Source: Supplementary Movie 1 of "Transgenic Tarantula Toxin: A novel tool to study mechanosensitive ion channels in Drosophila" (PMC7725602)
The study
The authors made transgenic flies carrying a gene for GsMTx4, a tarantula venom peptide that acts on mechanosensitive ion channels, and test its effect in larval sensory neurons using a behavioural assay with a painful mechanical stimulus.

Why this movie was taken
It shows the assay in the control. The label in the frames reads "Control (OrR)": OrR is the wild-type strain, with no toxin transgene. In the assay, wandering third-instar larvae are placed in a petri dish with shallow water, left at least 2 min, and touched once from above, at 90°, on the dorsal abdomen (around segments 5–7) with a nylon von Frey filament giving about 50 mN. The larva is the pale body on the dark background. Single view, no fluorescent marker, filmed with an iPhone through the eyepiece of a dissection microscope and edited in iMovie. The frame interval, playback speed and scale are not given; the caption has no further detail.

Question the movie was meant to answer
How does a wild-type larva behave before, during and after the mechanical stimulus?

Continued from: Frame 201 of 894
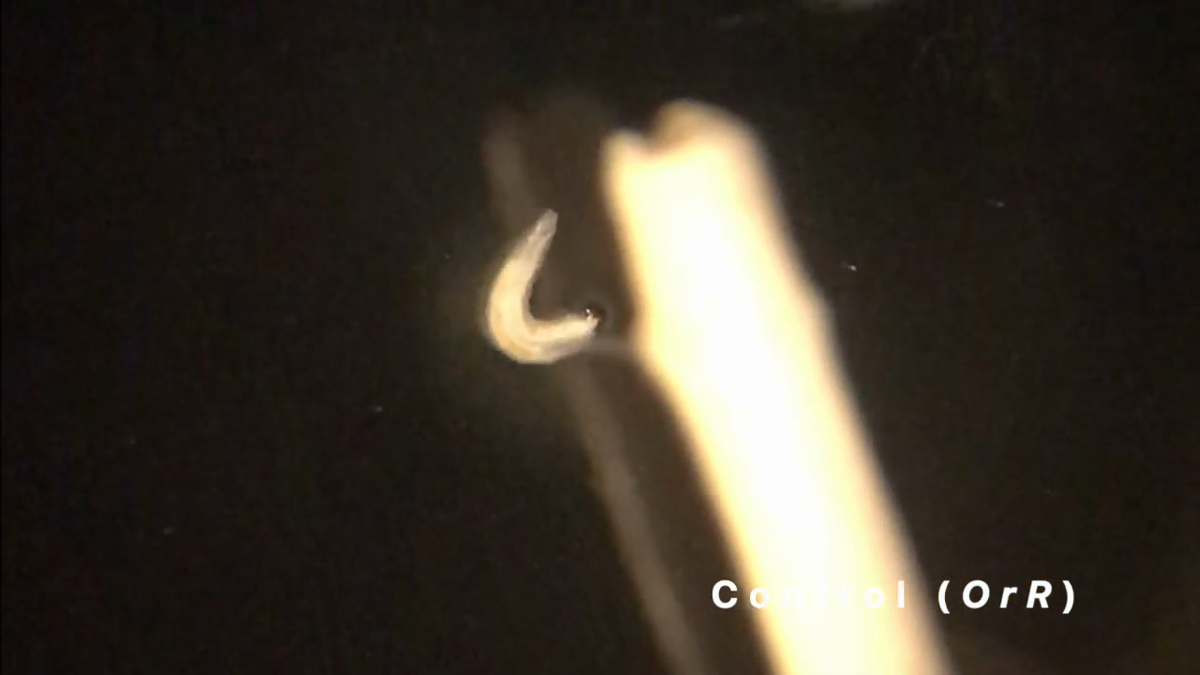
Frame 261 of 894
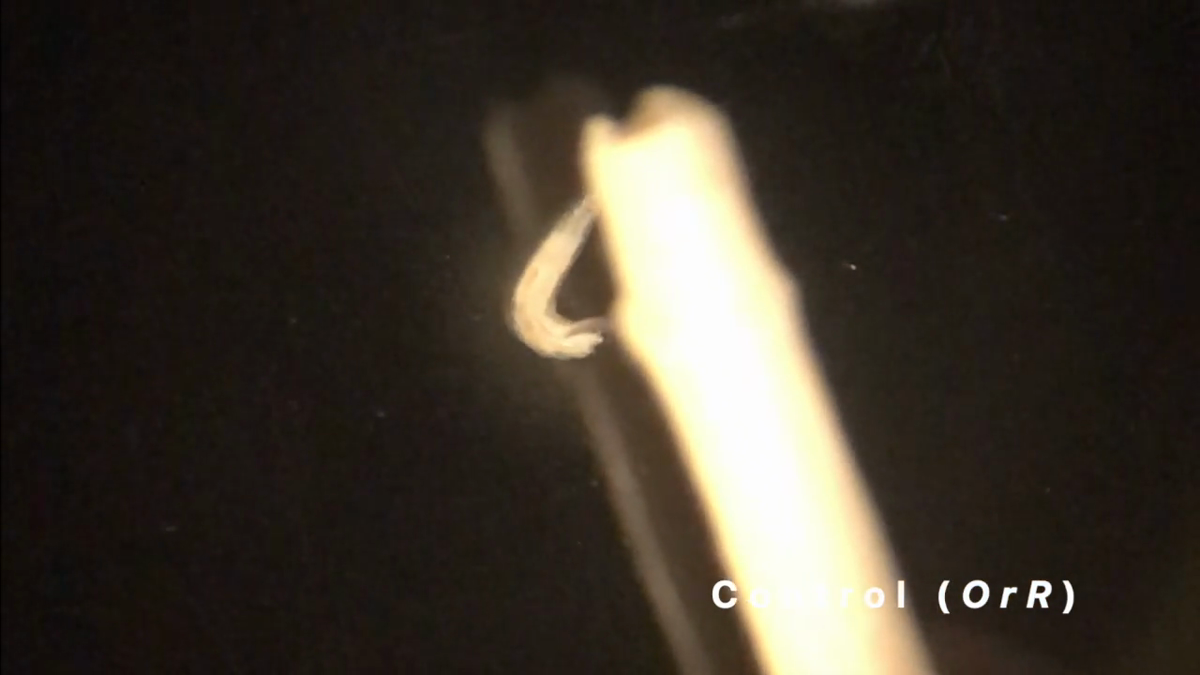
The larva is stretching its front half out again while the filament comes to lie across its posterior abdomen, and it still does not roll. The head extends early, shortens and blunts midway, then reaches farther until its tip meets the edge of the holder in this view. The anterior segments end up straighter and narrower, so their muscles are probably relaxing and letting fluid pressure lengthen them. The bend is now concentrated farther back, and the body has shifted about half a body width.

The filament has crossed from the outer to the inner flank and shows as a faint streak over the tail half, near the intended target. Contact is now more plausible, and the streak could include a shallow crease, but the overhead view cannot confirm pressing. The dimple at the spiracles fades, returns briefly, then disappears, consistent with the tail tilting or being nudged under water. Touch neurons may be active, but a slow reach without a jerk or roll gives no evidence of strong class IV drive.

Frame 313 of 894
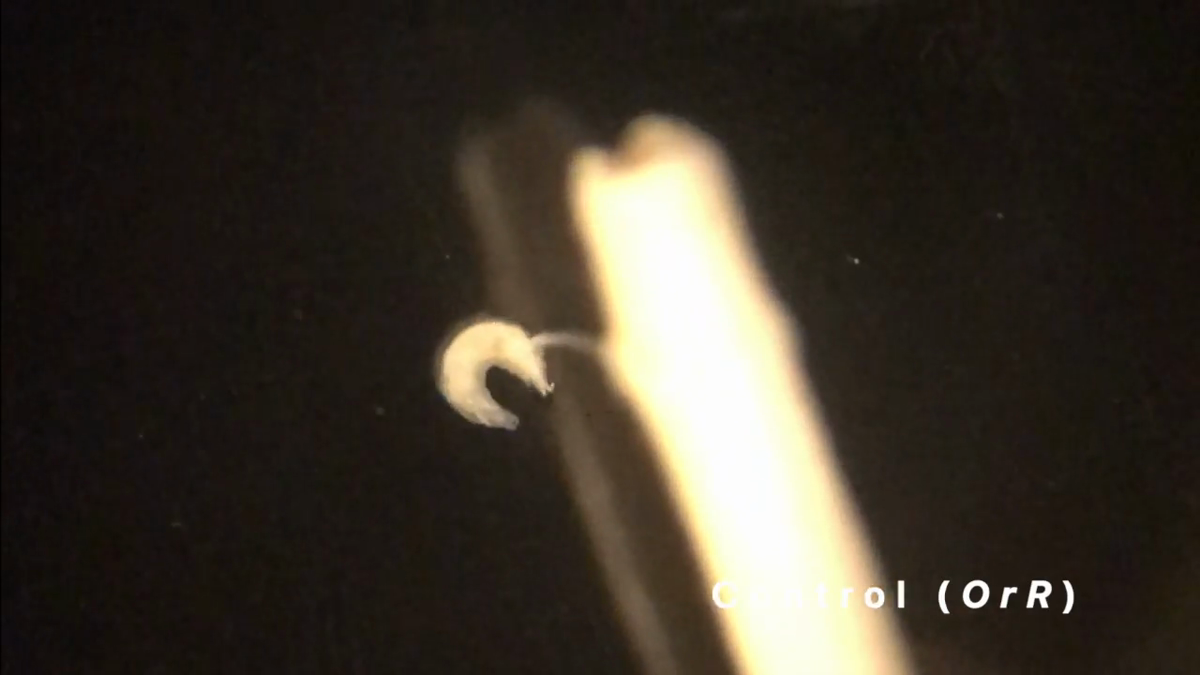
The larva now takes a clear mechanical load and answers with a fast, whole-body change of posture, the first convincing response to touch. The filament indents the posterior abdomen, kinking it just in front of the spiracles, and bows into a hook far more curved than during its approach. A von Frey fibre that buckles is near its calibrated force, so the stimulus is probably close to 50 mN, though perhaps slightly behind segments 5–7. The streak in my last note was probably this filament already in contact.

As the load builds, the head half straightens and disturbs the water surface, then whips to the opposite side through a brief S and tightens into a short, thick C, all while the filament still presses. The bend has reversed, leaving the touched flank outermost. Longitudinal muscles of the new inner flank have probably contracted strongly while the other side relaxed. Late in the interval the filament lifts off with a splash of surface water and the freed tail snaps inward, closing the C further; elastic recoil and muscle pull could both contribute.

This speed and timing fit class IV neurons recruiting the nociceptive bend, with touch neurons contributing. The blurred tip now only overlaps the edge of the flank, so the load is probably gone. A sideways roll is not yet demonstrated.

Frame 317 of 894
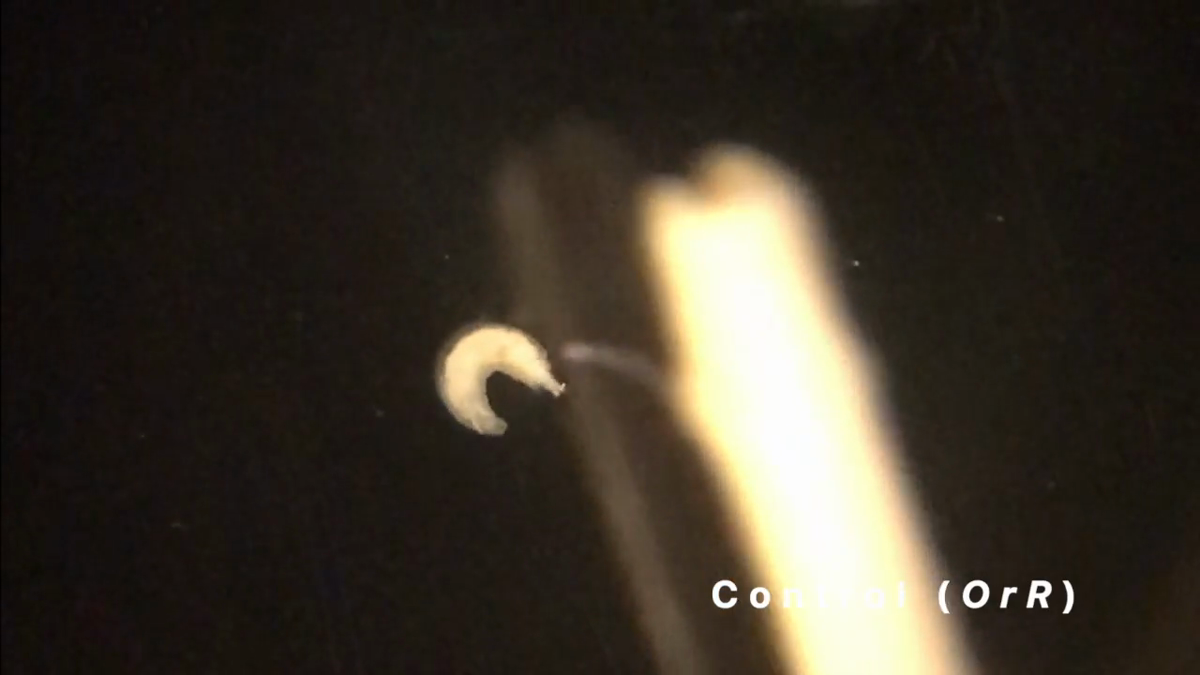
The larva keeps its C-bend after the filament lets go, so the posture is now being held by its own muscles rather than by the probe pushing it. The tip moves off the edge of the posterior flank early and keeps withdrawing, yet the bend stays reversed and the mid-body stays short and thick. Longitudinal muscles on the inner flank are probably still contracted. In other work, nociceptive circuits can keep driving escape beyond the brief stimulus, and that may be happening here.

Within the C, the head end draws back and shortens while the tail swings slightly outward, widening the gap between them. This could be the start of relaxation or recoil of the unloaded tail. A dark spot seen through the posterior abdomen stays near the middle of the body's width, so the larva has not yet turned around its long axis, and it has hardly moved sideways.

The freed filament springs back to a gentle curve, much straighter than its hook during contact. That supports real bending under load, and so a stimulus near its calibrated force.

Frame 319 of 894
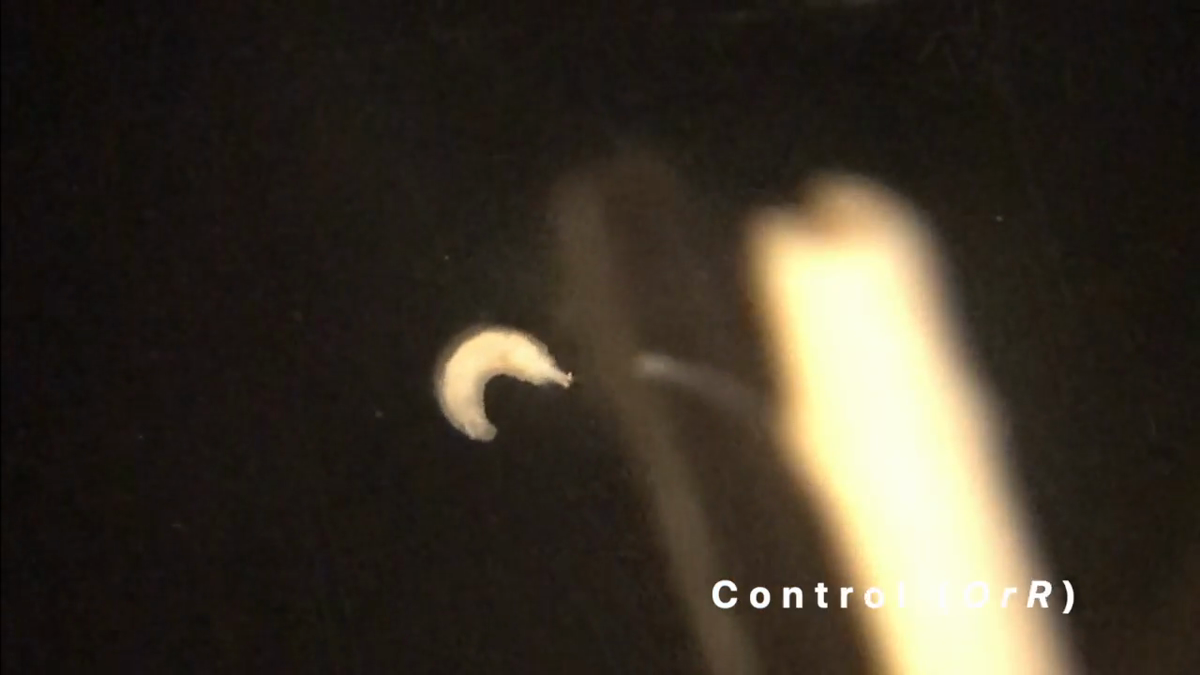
The larva keeps its reversed C-bend with the filament now well clear, but the bend continues to loosen. Its two ends spread apart: the spiracle-bearing tail swings a little farther outward and the head end shifts slightly the other way, so the gap inside the C widens into a crescent. The mid-body stays curved and almost in place. Longitudinal muscles of the inner flank are therefore probably still active near mid-body, while tension eases toward the ends.

Because the tail keeps moving outward after the tip has left, simple recoil from the filament becomes a less complete explanation, though water drawn along by the retreating probe could still help. Partial unbending could be the end of a brief withdrawal, or an adjustment as the body begins to twist, since in other work rolling larvae stay bent while contraction shifts around the body (PMC13615696). The dark spot in the posterior abdomen has moved only slightly toward the inner edge, too little to call a roll.

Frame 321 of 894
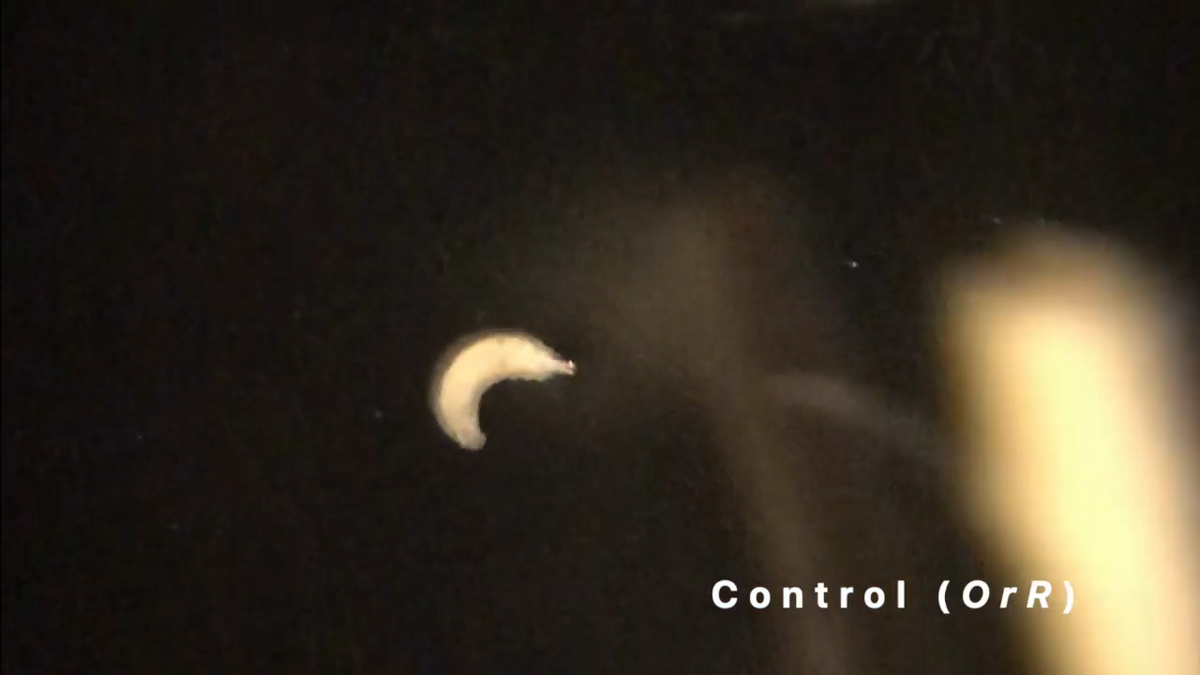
The larva goes on easing out of its C-bend without any load on its body and shows the first sign of turning around its long axis. The dark spot in its posterior abdomen slides closer to the concave edge while another comes into view at the convex edge, so the upper surface is probably starting to turn toward the inside of the bend. The step is small, and one short interval cannot separate the start of a roll from a brief tilt like the one before the touch.

The spiracle-bearing tail and the head end again move apart, each by only a fraction of a body width, while the mid-body stays thick, curved and almost in place. Inner-flank longitudinal muscles are probably losing tension toward both ends while those near mid-body stay shortened. With the probe roughly a body length beyond the tail and retreating, this is more likely the larva's own muscle activity and elastic recoil of the fluid-filled body than a push, though leftover water flow could add to it.

The head tip keeps a slight inward hook, so the thoracic segments have not fully let go.

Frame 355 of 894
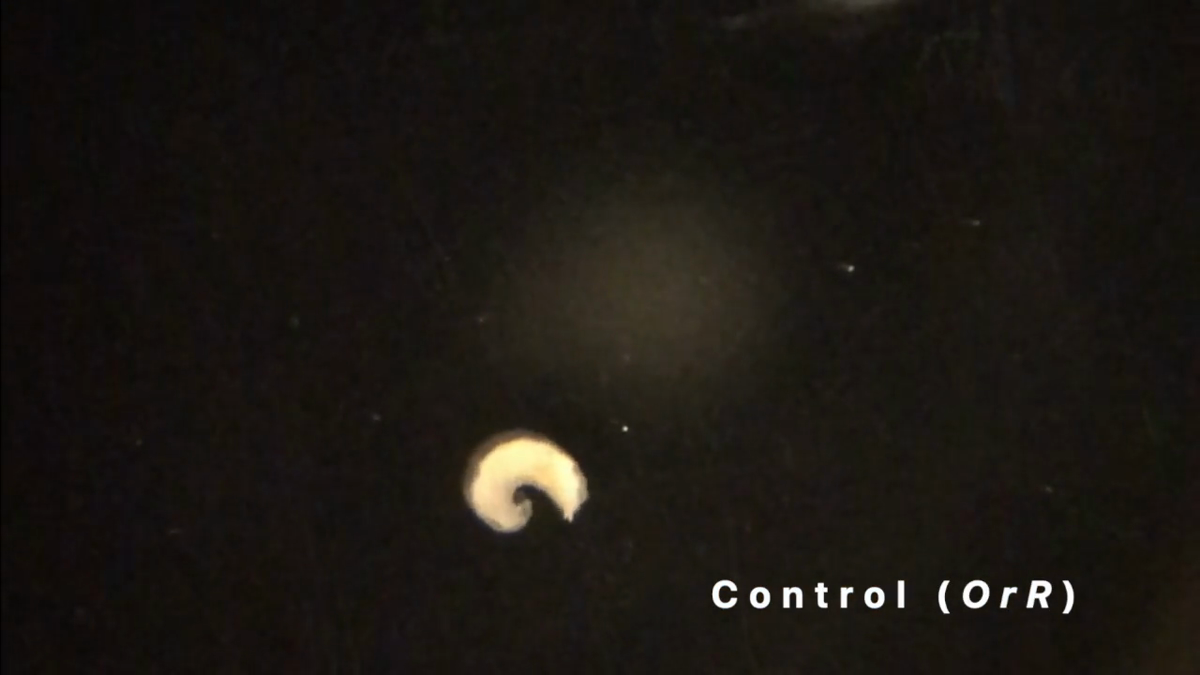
The larva now rolls: with the probe gone, its body turns around its long axis while it moves sideways. Dark structures seen through the posterior abdomen, perhaps gut contents or gonads, cross from the convex edge over the upper surface to the concave edge, one after another, and the paired spiracles narrow from a fork to a single point. That is at least about half a turn. The whole body shifts about two and a half body widths toward its concave side, the same way its upper surface is turning, as expected of a body rolling over the dish; fixed specks stay put.

The larva first unbends into a long, shallow arc and turns mostly while the bend is loose. It then snaps into a C tighter than any before, head tucked inside, and holds it nearly in place; here the turning slows and its spots hold their positions. The earlier loosening was therefore not the end of the response.

In other work, the roll is driven by contraction that travels around the circumference and peaks in the muscles inside the C (PMC13615696). With no load left, sustained activity in the nerve cord's escape circuits is the likely driver. A turn this large, with matching travel, goes well beyond the brief tilt before the touch.

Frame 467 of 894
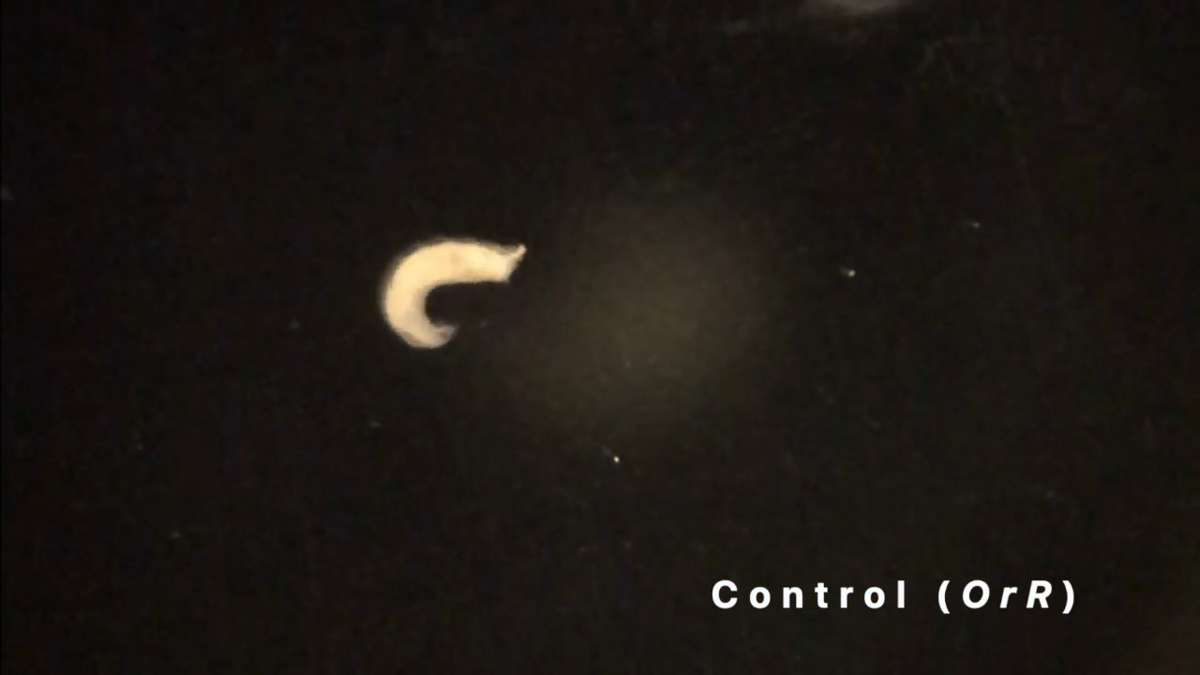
The larva reverses direction and rolls repeatedly, the corkscrew escape this assay is designed to provoke. The same dark spots in its posterior abdomen now enter at the concave edge, cross the upper surface and leave at the convex edge, always in that order. The whole pattern returns about every 38 frames, giving between two and a half and three turns. Such one-way circulation cannot come from bending from side to side.

The body travels almost five body widths toward its convex side, again the way its upper surface turns. Rolling without slipping would carry it nearly nine, so it is probably slipping in the water. Each inward curl may also push water: a nearby floating speck drifts the opposite way early on while other specks barely move.

Three times, about once per turn, the larva opens its front half and then curls its head in again. The concavity keeps facing the same way while the body turns, so a different face of the larva, not one fixed flank, lies inside it each time. Contraction is therefore probably passing around the circumference, muscle group by muscle group, as measured in other rolling larvae (PMC13615696). Lasting activity in the Goro escape pathway is a likely driver, though neither it nor class IV activity can be read directly.

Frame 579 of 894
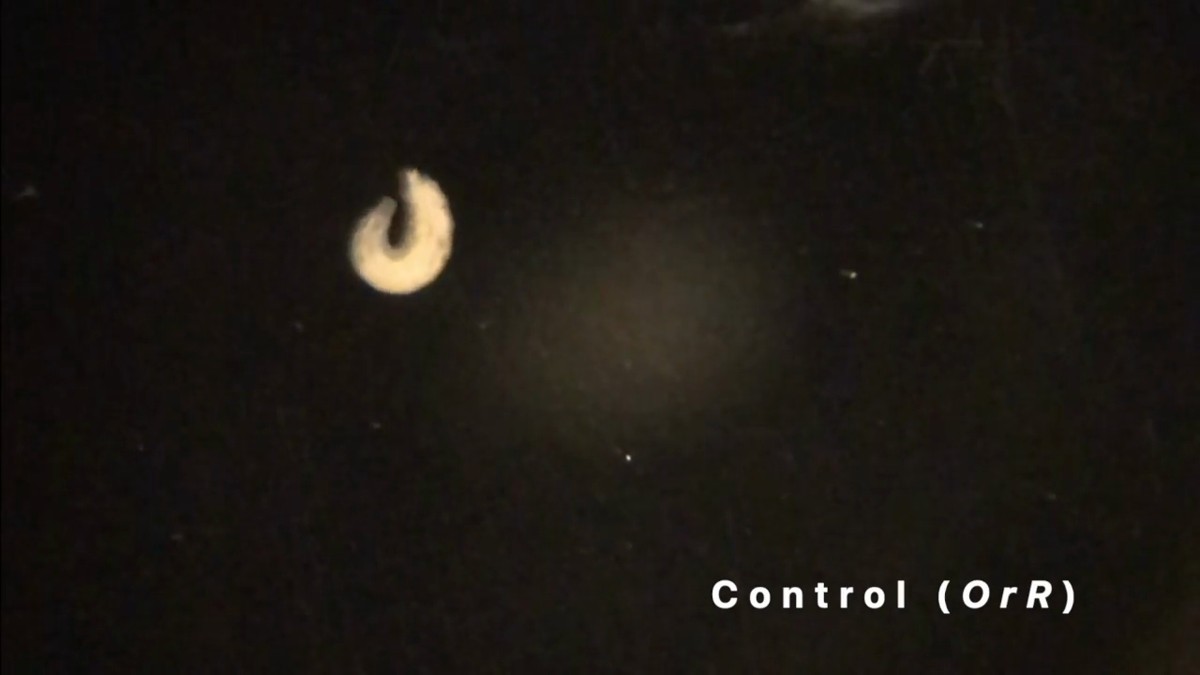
The larva's regular rolling breaks up into flexing to both sides with partial turns between. It opens its C, bends the opposite way into a U, returns to the first side as a shallow arc, then reverses again and curls tightly. Dark spots in the posterior abdomen still cross the upper surface, but without the earlier steady period, and they change direction when the bend changes side. Contraction is therefore probably no longer circling the body steadily, and alternating left–right bending is taking over.

The body gains only about one and a half widths overall, because it swings out and back as the bend changes side. During the last reversal it forms a shallow S, with the head end not yet following the rest, so that change of side is mainly a bend passing along the body, although water drag on the head could contribute.

Near the end the turning stops: a dark midline streak with a spot beside it settles in view and stays, the pattern the larva showed before the touch, so it is probably upright again. In other work, larvae escaping noxious heat pass through a transition of lateral bending with occasional rolling before they crawl away (PMC5869015), and this stretch resembles it. Fading nociceptive drive or lingering arousal could both produce it.

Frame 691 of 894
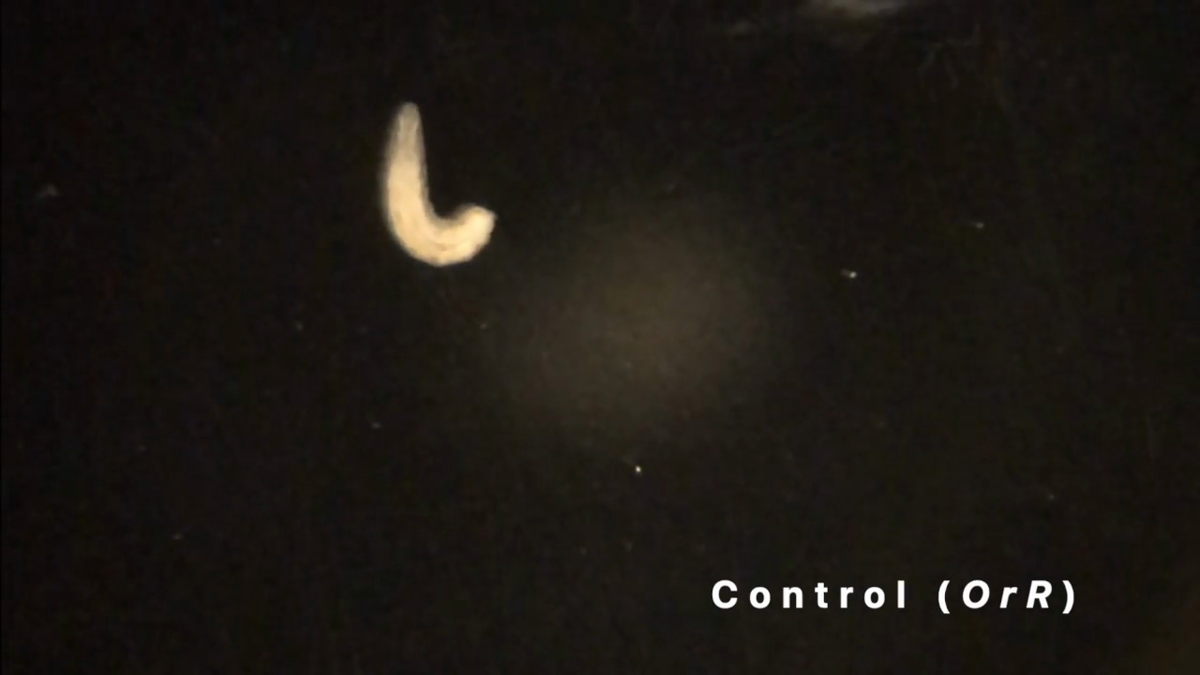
The larva has calmed down: it gives up its alternating strokes and slowly unwinds its C into a J, now looking more like its exploratory posture before the touch than an escape. The tapered head half straightens, narrows and lengthens in steps, mostly early, then largely holds its pose. Longitudinal muscles on the inner flank of the thorax and anterior abdomen have probably relaxed, letting fluid pressure extend the front. The blunt tail half opens too but stays hooked, so posterior inner-flank muscles probably keep more tension.

The body moves only about one width, and a few floating specks drift as well, so slow currents may contribute to that shift. Over a similar stretch earlier, the larva reversed its bend repeatedly; here it never does, and no sideways roll appears. Motor drive has probably fallen as nociceptive or arousal activity faded, though a pause between swimming bouts would look the same.

